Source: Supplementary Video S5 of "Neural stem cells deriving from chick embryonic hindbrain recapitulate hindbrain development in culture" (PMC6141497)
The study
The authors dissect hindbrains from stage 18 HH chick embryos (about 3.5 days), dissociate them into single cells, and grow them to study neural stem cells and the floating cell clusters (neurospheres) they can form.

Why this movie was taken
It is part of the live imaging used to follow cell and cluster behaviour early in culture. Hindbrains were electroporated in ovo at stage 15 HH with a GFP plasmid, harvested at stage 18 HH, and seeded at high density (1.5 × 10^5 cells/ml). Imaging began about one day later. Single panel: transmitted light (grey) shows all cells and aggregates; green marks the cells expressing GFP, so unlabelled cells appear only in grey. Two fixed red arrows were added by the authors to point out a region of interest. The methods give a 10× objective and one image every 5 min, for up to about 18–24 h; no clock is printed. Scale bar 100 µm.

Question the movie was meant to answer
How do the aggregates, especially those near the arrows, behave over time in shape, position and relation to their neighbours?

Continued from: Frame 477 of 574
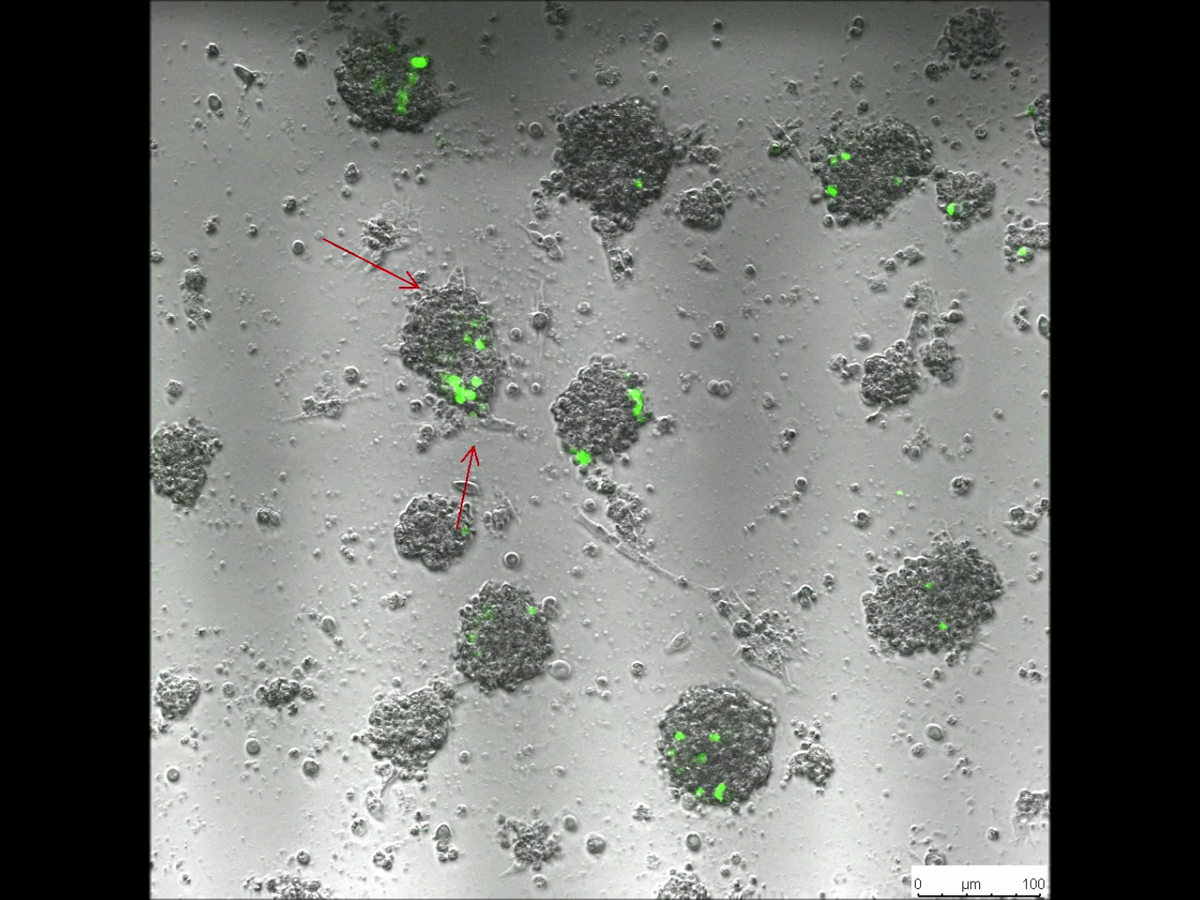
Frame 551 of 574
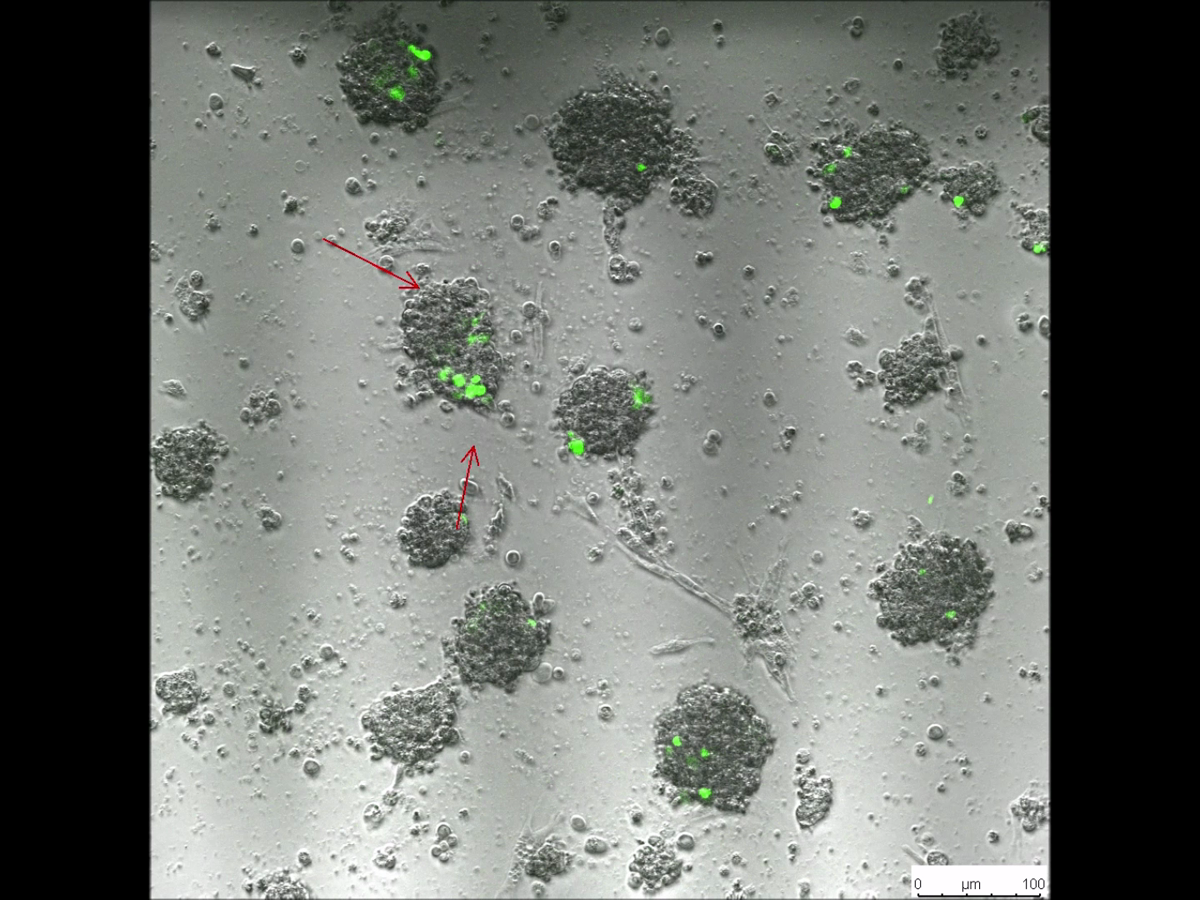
The system is still consolidating, with slow rounding at merged sites and small clumps being recruited. The lower-right cluster becomes nearly circular, so that fusion has gone almost to completion. The small clump beside the large neighbour gradually closes up against it, and small clumps at mid-right gather into one. The lower-left pair, by contrast, stays in contact without merging.

The arrowed body shortens slightly but remains elongated, even though the flat cells at its base become much less evident. They were therefore probably not its only restraint, as note 477 suggested; slow cell rearrangement may also limit rounding. Its GFP cells remain mostly low.

Below the right-hand neighbour, aligned slender cells build a thicker cable. Its junction with the spread clump looks tenuous midway, then firms up, yet its ends hardly approach. The near end stays spread on the dish beside the neighbour's loose cells, and the clump's fan of processes probably anchors the other, so any tension would be borne by the dish rather than drawing clusters together.

Recruitment is not universal: a spread clump left of the arrowed body draws in its processes and moves away. Fewer GFP cells show in the large lower cluster, possibly from focus rather than loss.

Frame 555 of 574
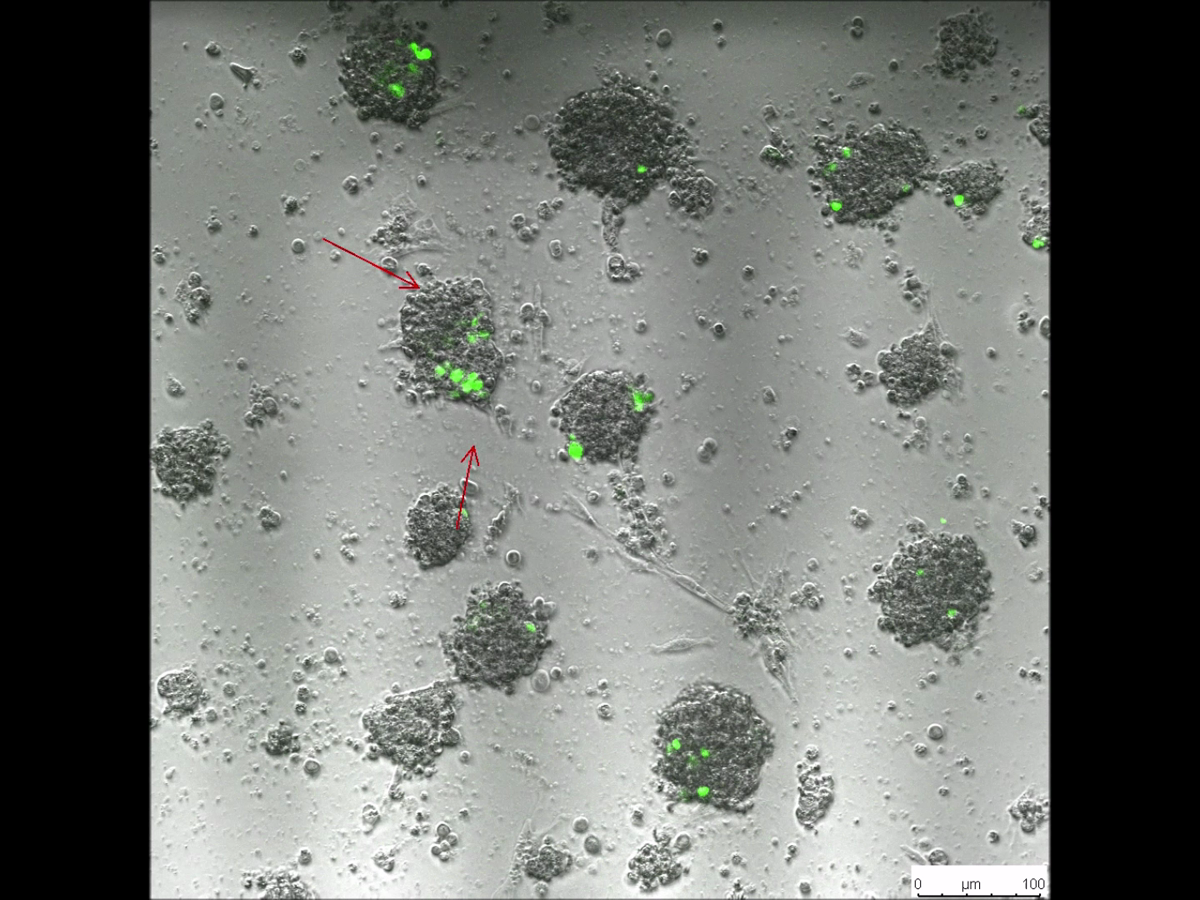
The fused clusters barely change, while single cells around them keep changing their grip. This interval holds only one new image, nominally 5 min after the last, so it shows what is fast here: attachment and detachment of individual cells, rather than rounding, which takes hours.

The small cluster below the lower arrow draws its left side in by a few micrometres and becomes a narrower oval, continuing its gradual tightening. This fits cohesion and cortical tension and needs no division.

Anchorage changes in both directions. Beside the base of the arrowed body, where a rounded cell lay, a spread, spiky cell now grips the dish. At mid-right the elongated cells flanking the cluster go the other way and draw back their lower ends. At the lower left, an already compact clump shifts its position as a unit. The cable below the right-hand neighbour still spans to the spread clump without a clear change in thickness.

The arrowed body stays elongated, with its brightest GFP cells still low; mixing remains limited.

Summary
Dissociated hindbrain cells rebuild tissue through a contest between cell–cell cohesion and grip on the dish. Cadherins and cortical tension are the likely drivers, but the movie labels neither. No clock is printed. Each image is held for about five frames, so there are 112 images; at the methods' 5 min spacing the movie lasts about 9 h. Movie 4 shows the same field and overlaps the start of this one. There, about 7 h before frame 1, the upper arrowed cluster and its large neighbour were a single aggregate that then parted.

Clusters first compacted and shed some strands and feet (frames 1–141), including the last strand between those former partners. Processes from the two arrowed clusters then met and shortened (around 121–141). The clusters touched around 150 (about 2.5 h), a neck joined them (267, about 4.5 h), and the waist filled to make one elongated body (407, nearly 7 h). The upper-right pair merged by 267. The lower-right pair touched by 337, formed one mass by 477 and was nearly circular by 551. At the lower left, an elongated cell crossed from one cluster to the other before 337, became the strand joining them by 407, and the strand shortened, but those clusters still had not merged at 555.

The reverse also occurred: a far-right aggregate split (211), and a GFP cell was shed, dimmed and probably died. One half of the split aggregate docked on the upper-right mass (337) but stayed a separate lobe to the end. Anchorage stayed reversible throughout.

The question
The movie answers this clearly for behaviour and only partly for cause. The two arrowed aggregates begin separate (1), are linked by processes and come close (121–141), touch (about 150), join (267), remain two-lobed (337) and become one body (407–555). Whole-cluster movement brings them together; growth need not. In other neural stem cell cultures, spheres were drawn together and fused within about 0.5–3 h, relying on filopodia (PMC3367915); here contact to one body takes roughly 4 h. GFP cells stay mostly in the former lower lobe, so mixing is limited. Other clusters round up, fuse, split or stay apart, so proximity does not guarantee fusion: the right-hand neighbour never joins the arrowed pair. Clusters here are therefore not reliably clonal, and their size does not measure division. Traction, adhesion and the contribution of proliferation remain unresolved with these labels.

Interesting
1. The large neighbour, almost unlabelled apart from a GFP cell at its edge, travels roughly 65 µm away from the arrowed pair, mostly after frame 141, and trails a tail of cells by 477. It thus goes on moving away from its former partner after the last strand has gone. The small clump beside it travels in the same direction by about 50 µm from a trailing position, so it is unlikely to be pulling it; collective migration of cells on the dish is a better guess. Traction-force imaging, and laser cutting of the tail and contacts, would test it.

2. In the right-hand neighbour, bright GFP cells lie at the rim from 141 to 555, after one group travelled there. They could be sorting outward by adhesion or by neuronal fate: in chick hindbrain spheres, neuronal markers are reported mostly at the periphery and SOX2 throughout (PMC10911165). A few cells in one cluster make this weak evidence. Confocal tracking with SOX2, neuronal and N-cadherin staining would test it.

3. Slender cells build a cable below the right-hand neighbour (477–555), yet its near end rests on the dish beside the neighbour and its ends hardly approach. It may be a path for migrating cells or neurites rather than a contractile tether; the paper's Movie 9 is described as showing a cell migrating on a cable between two spheres. I am unsure; laser cutting would test tension, and neuronal, glial and mesenchymal markers would identify the cells.

